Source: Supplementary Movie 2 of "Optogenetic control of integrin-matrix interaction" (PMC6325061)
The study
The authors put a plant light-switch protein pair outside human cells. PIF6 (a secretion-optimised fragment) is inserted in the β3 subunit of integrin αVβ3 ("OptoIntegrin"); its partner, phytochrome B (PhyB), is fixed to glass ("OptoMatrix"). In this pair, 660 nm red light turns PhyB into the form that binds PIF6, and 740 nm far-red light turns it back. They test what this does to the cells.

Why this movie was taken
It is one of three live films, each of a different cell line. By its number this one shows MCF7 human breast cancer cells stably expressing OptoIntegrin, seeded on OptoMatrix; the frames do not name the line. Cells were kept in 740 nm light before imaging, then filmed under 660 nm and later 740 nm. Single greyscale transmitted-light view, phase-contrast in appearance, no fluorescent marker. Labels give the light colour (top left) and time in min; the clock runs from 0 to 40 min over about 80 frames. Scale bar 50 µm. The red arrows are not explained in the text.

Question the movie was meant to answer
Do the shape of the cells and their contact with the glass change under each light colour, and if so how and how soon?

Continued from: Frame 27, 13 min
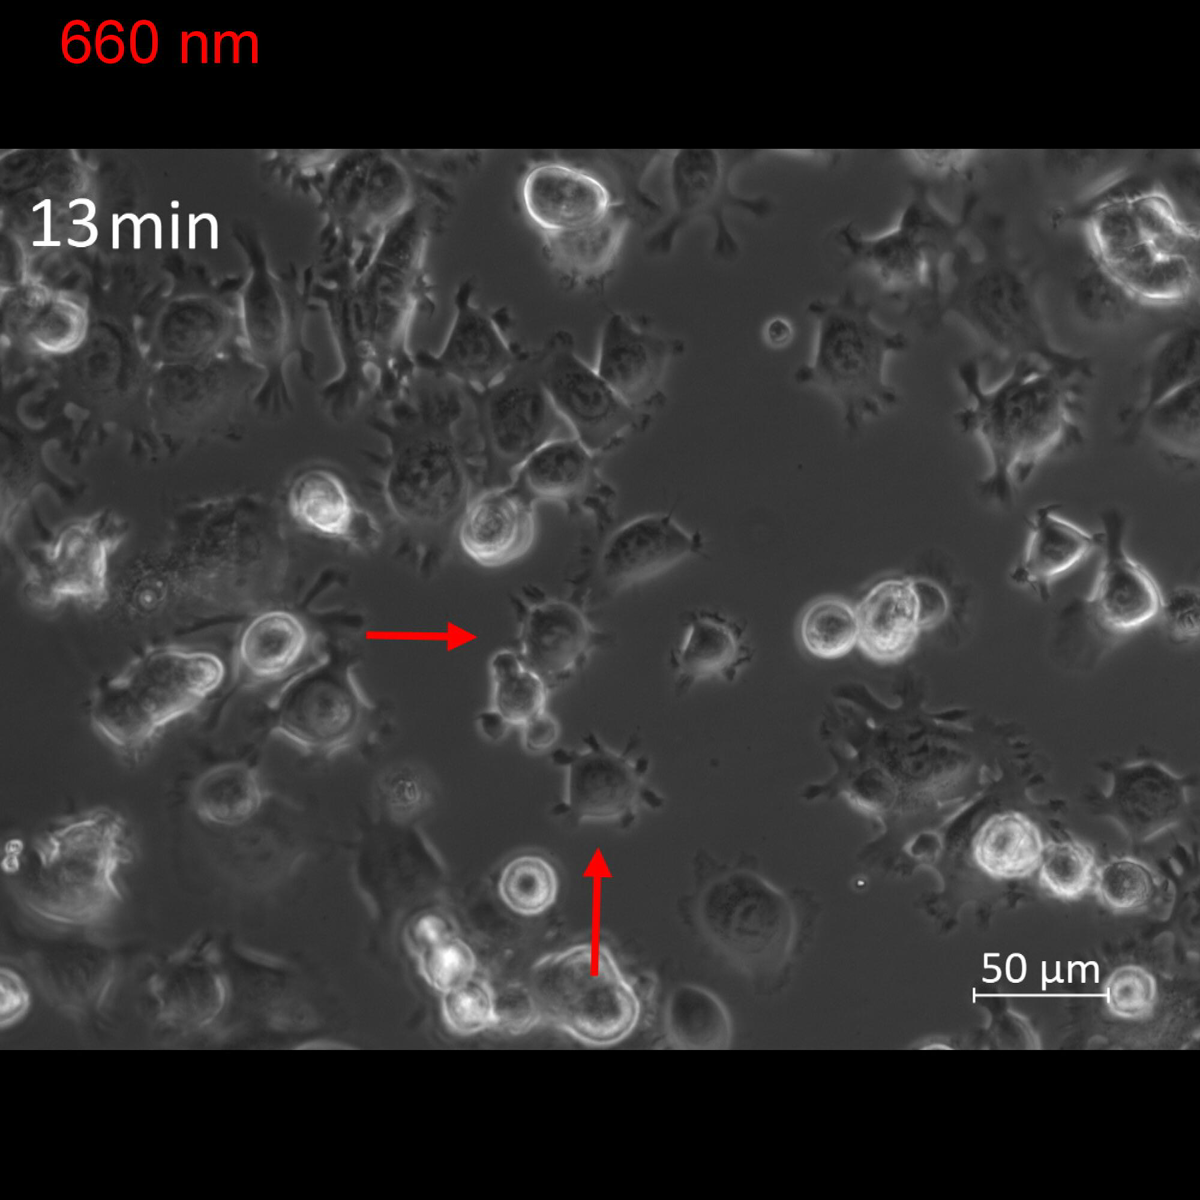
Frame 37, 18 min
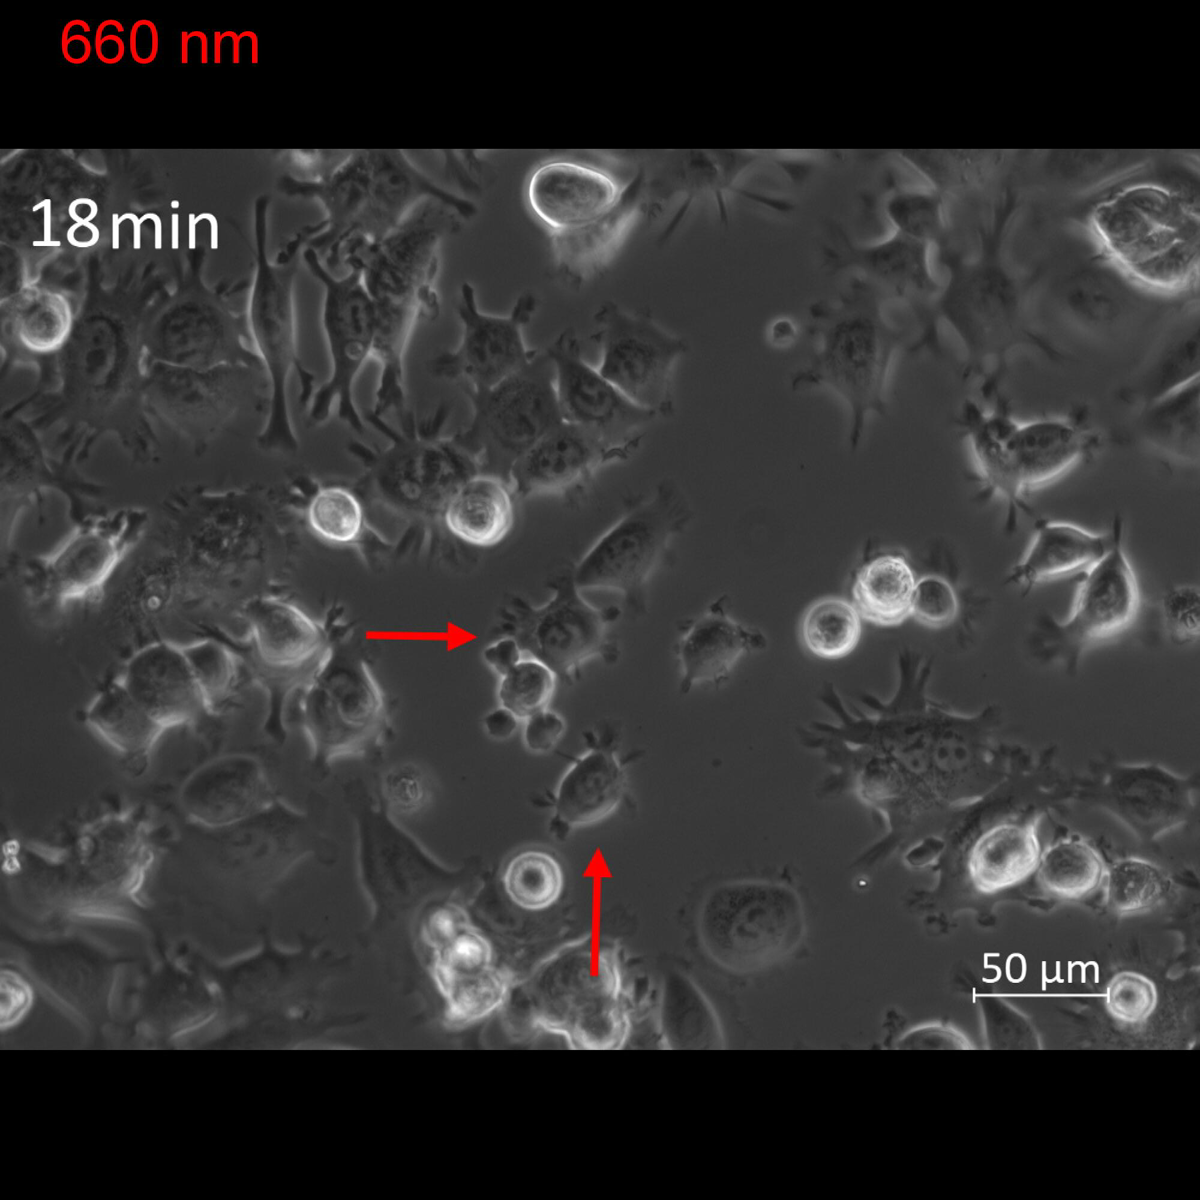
Under steady red light the cells now diverge: some keep flattening while others shorten or lose arms, so adhesion and contraction compete rather than settle. The round cell left of the arrowed pair keeps its thick body until about 17 min, then flattens as its long arms toward the pair draw in, probably because tension pulls body and anchors together. The upper-left spindle stretches from roughly 65 to 95 µm between club-ended feet, suggesting strong grip at both ends. The half-moon cell re-extends toward the upper right, and the small cell right of the pair broadens and dims.

The arrowed single cell goes the other way, narrowing to a tilted oval with arms mostly at its ends, mainly after 16 min. The star at upper right loses its upper arms at about 15–16 min and draws in with a brighter flank, resolving into two joined bodies, so it was probably two cells; contraction presumably outpulls bonds there.

The arrowed pair's outer cell keeps its lobes for minutes, as expected of anchored or rounded-up arm ends rather than of blebs that come and go. Right of centre the two round cells still do not spread, while the smaller cell beside them keeps its fan of projections on the glass.

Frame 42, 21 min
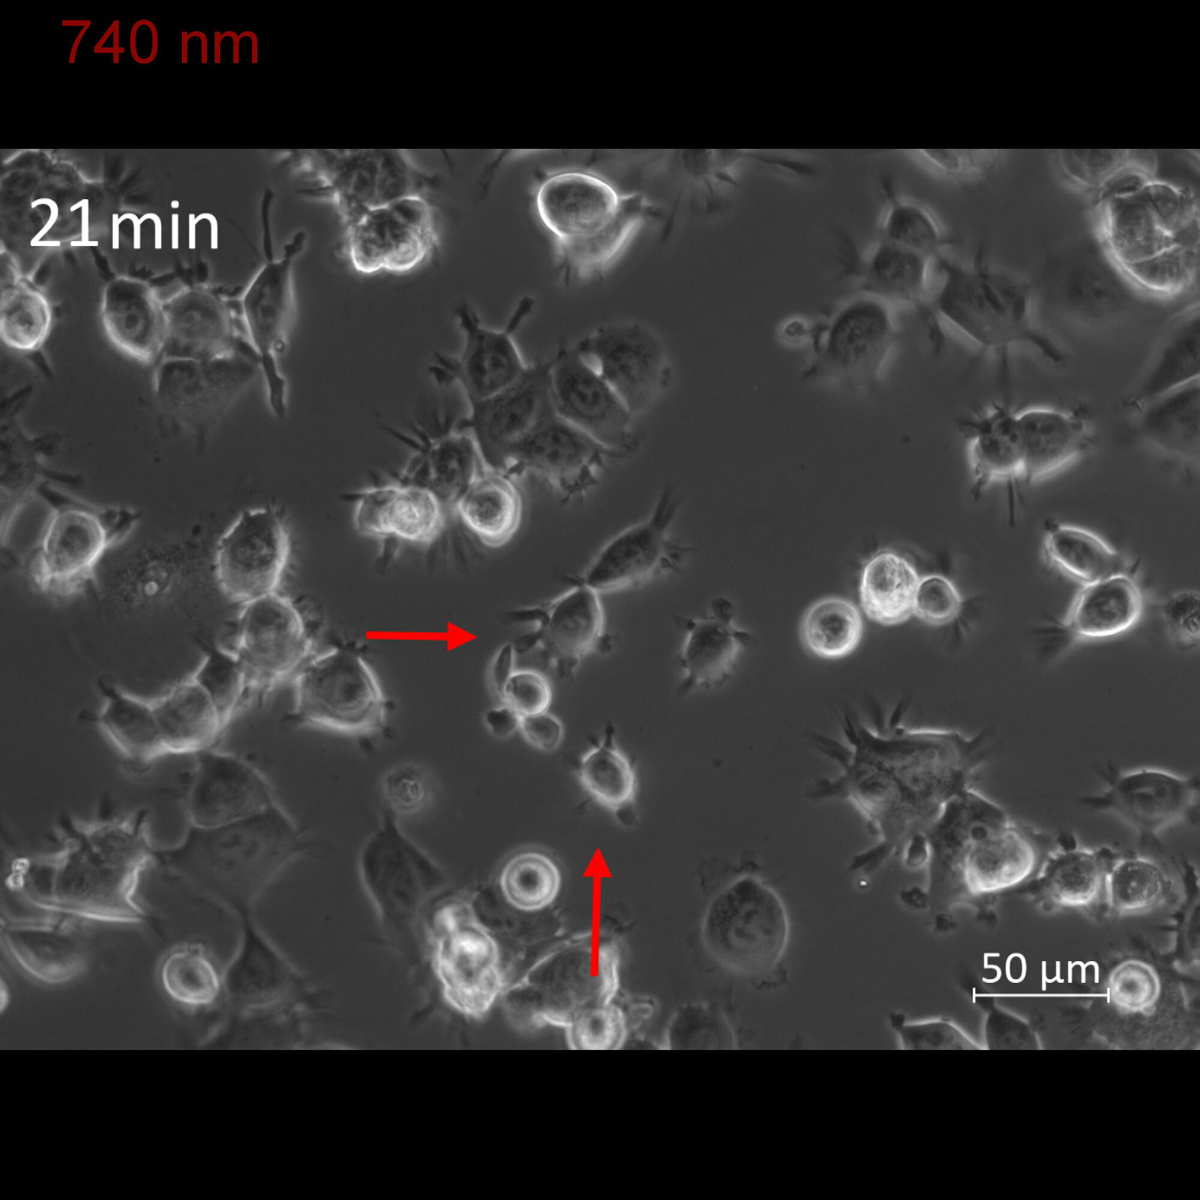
Switching to far-red, at about 20 min, lets go of grip that the cells had been pulling against, and many recoil at once. Far-red should turn PhyB off quickly and drop PIF6, so cortical actomyosin tension probably outpulls the remaining contacts. In the first 740 nm frame, the long-armed cells beside the upper-left spindle collapse upward into a bright, lobed mass, and a flat cell two places to the spindle's other side rounds up. The very flat, ragged cell next to the granular debris at left also shrinks, becoming a haloed oval by 21 min. Across the field the bright halo area of thick cells, lowest at the end of red, rises by about 40% within a minute. Cells that never spread keep their look, so this is not a focus change. This sudden, light-timed reversal after minutes of slow remodelling supports PhyB–PIF6 binding as a main source of the grip, without excluding native adhesion.

Release is incomplete: the spindle shortens but keeps both feet, the large cell right of centre keeps its fingers while its margin draws in, and the central group stays mostly flat. Residual bonds or native contacts probably hold these. The arrowed single cell had already begun shrinking under red light, so only its later rounding can reflect far-red. The arrowed pair's partner narrows, while its outer cell keeps its lobes.

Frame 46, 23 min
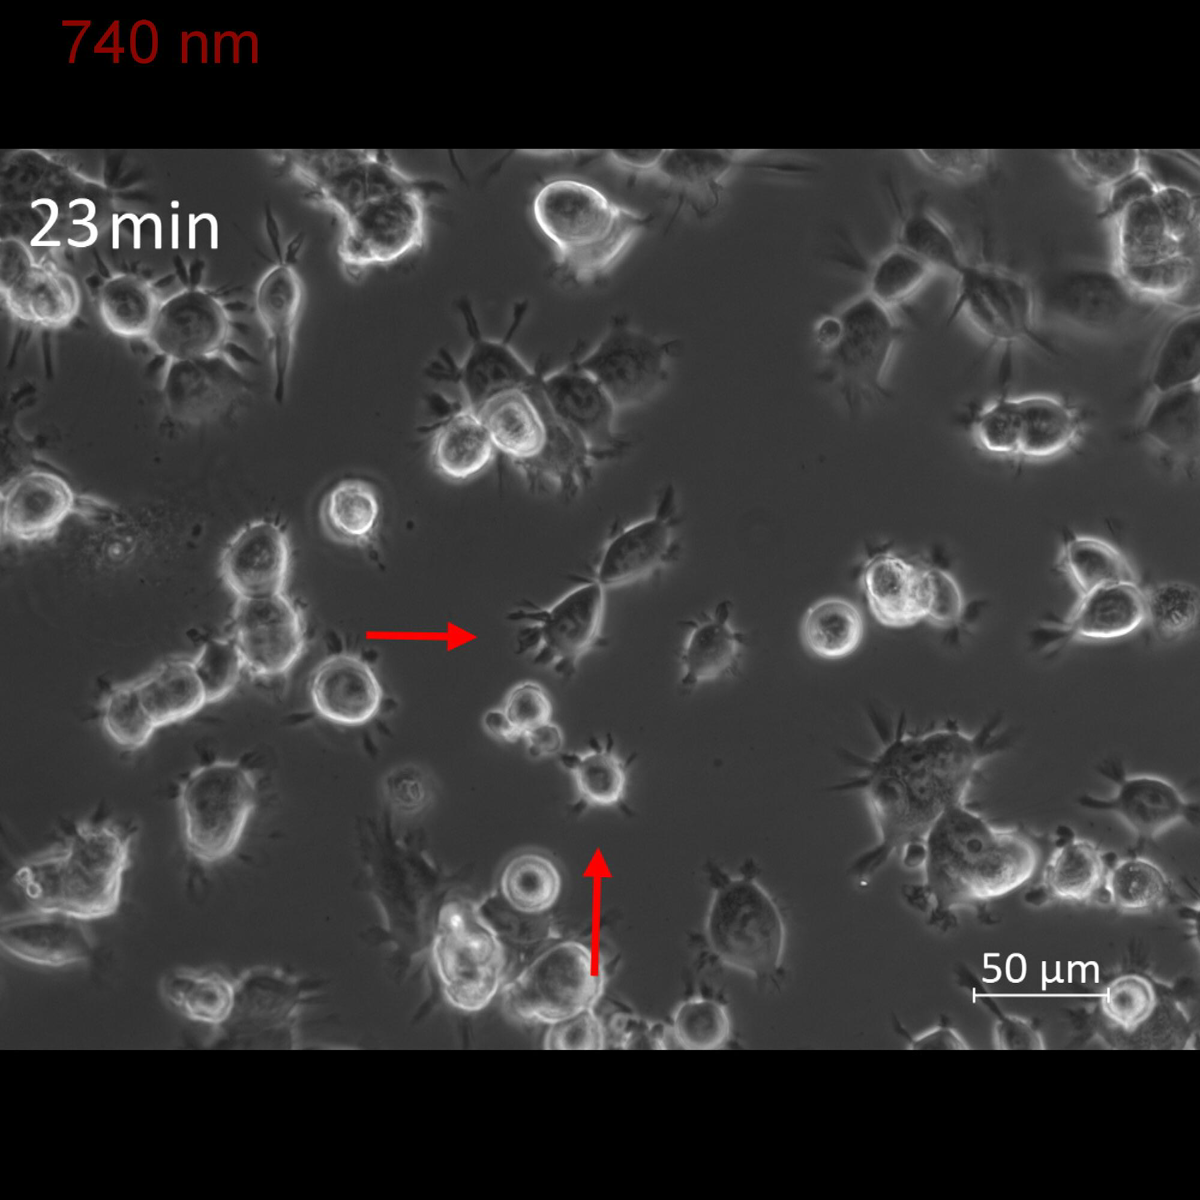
Far-red release is still working through the population: bodies round up in turn while many edges stay tethered. In the upper-left group the middle cell's margin draws in by about 22 min, leaving a crown of dark radial spikes. Because these appear as the body retreats, they are probably retraction fibres, membrane strands still held at residual bonds, rather than new protrusions; HeLa cells that partly lose adhesion also round up by actomyosin contraction and leave such fibres (PMC10165398). The spindle's body thickens into a bright oval strung between a thin upper stalk and a long lower tail, so both ends still hold.

The central group, flat at 21 min, now yields too. A bright cell that was already round under red loses its tethers and comes apart from the group; the spiky cell beside it snaps up against the group in the last half minute, together with its round neighbour, so cell–cell adhesion probably outlasts its hold on the glass. The angular cell left of the arrowed pair and a flat pair below it also round up.

The arrowed single cell shrinks to an almost round body, roughly 18 µm, with short spikes. The pair's lobed outer cell separates from its partner. The large cell right of centre still holds its fingers, so release remains uneven.

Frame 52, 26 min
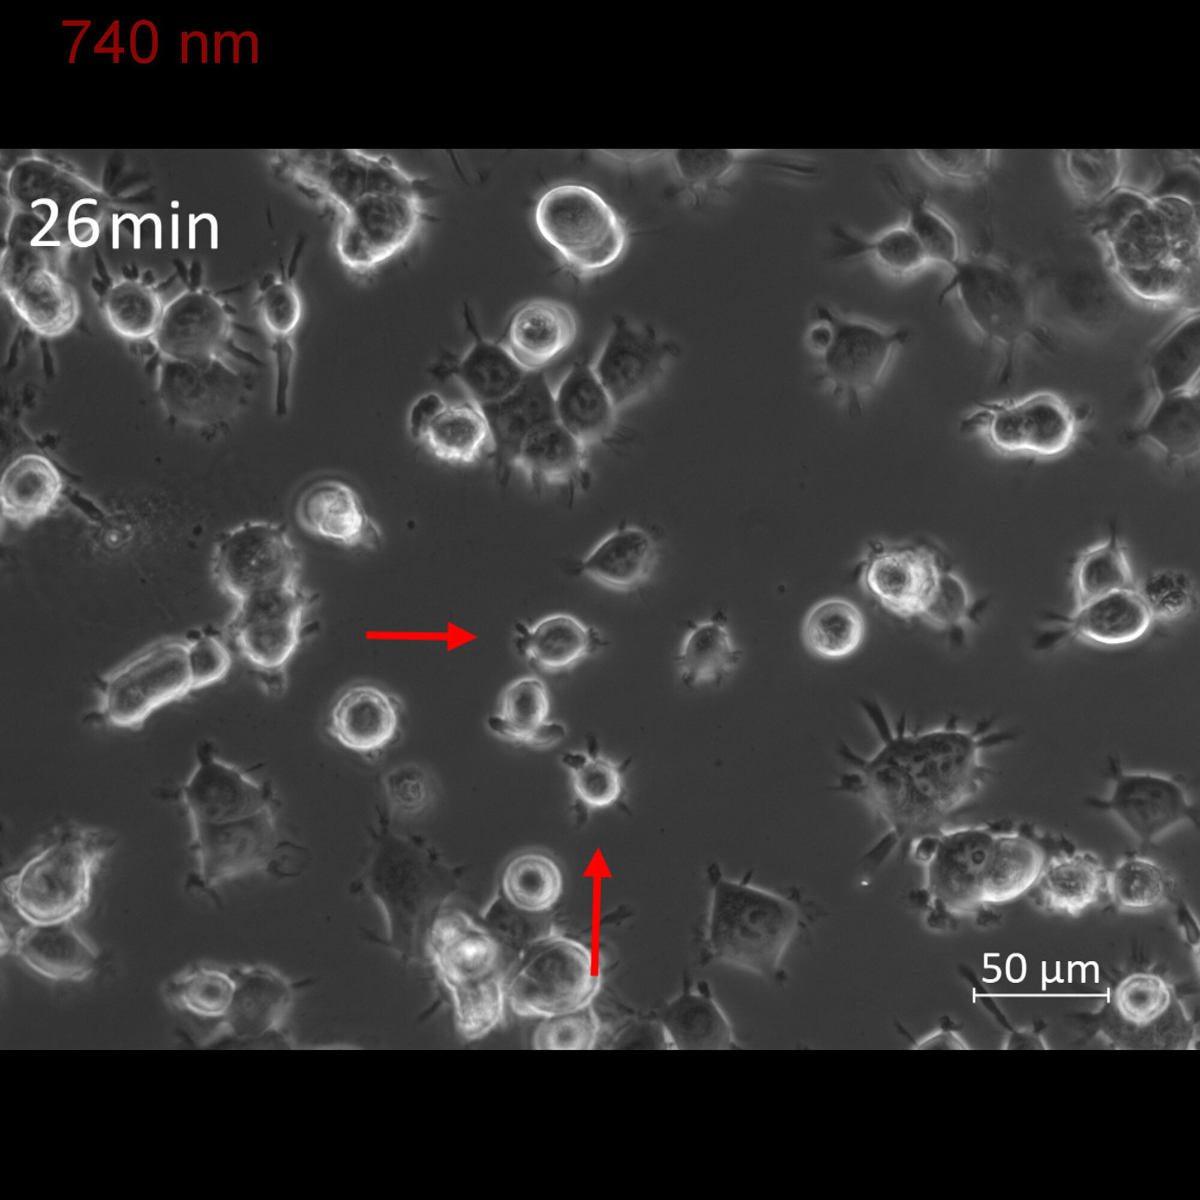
Far-red now separates cells into those that let go fully and those that regain some grip. The arrowed pair's partner and the half-moon cell above it stay joined at a narrow tip until about 24 min, then part and round up within one frame. The sudden recoil suggests that this link held tension until it, or nearby anchors, failed. The upper-left spindle's upper stalk thins and breaks at about 24–25 min, leaving fragments on the glass and a rounded body on its lower tail. The partner keeps club-ended feet, while the half-moon cell soon redraws a point. The round cell to their left loses its arms and shifts as a smooth disc, and the round neighbour that had been pulled onto the central group moves across it, so both seem barely anchored.

The arrowed single cell stays small, round and spiky. Yet several cells flatten: the thick body at lower left thins into an angular pair with a visible border, and two cells near the bottom broaden or lose their halo. Native integrin adhesion or residual PhyB binding could support this regained spreading under far-red, so some of the cells' grip may not depend on the light.

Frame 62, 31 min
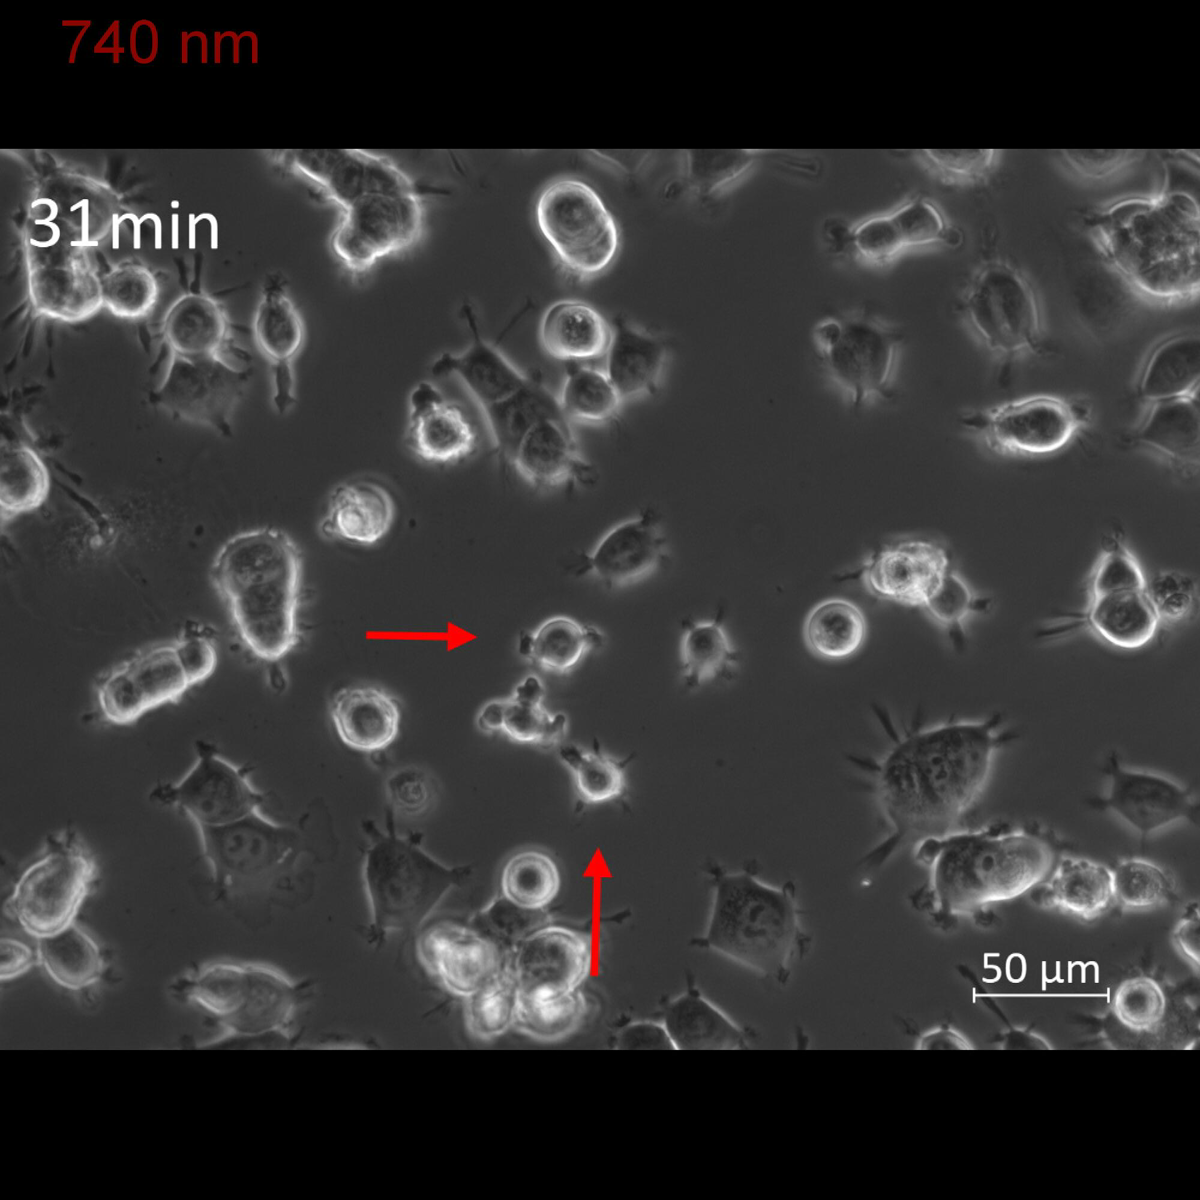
Under far-red the population has reached a rough balance: single links still fail suddenly, but the overall extent of spreading barely changes, so releases and respreading nearly cancel. At upper right, the flat cell and the small pair it was tethered to come apart within the first minute: the pair recoils into a compact dumbbell and the flat cell draws in among radial spikes, as stored tension would predict. In the central group one cell rounds up by about 27 min while its neighbours stay flat, so release is cell by cell even within a clump.

Elsewhere cells seem to trade grip on the glass for grip on each other. The doublet left of the arrowed pair separates from its neighbours at about 28 min and contracts into one smooth body. The large cell right of centre first draws out its right-hand corner, to about 28 min, then tightens slightly, while its left-hand fingers stay put, which supports retraction fibres.

The arrowed single cell and partner barely change. The pair's outer cell pushes out several new lobes, so at least these are active, probably from cortical contraction or blebbing, though damage remains possible. At lower left and bottom, angular cells stay spread under far-red, probably on native or residual contacts.

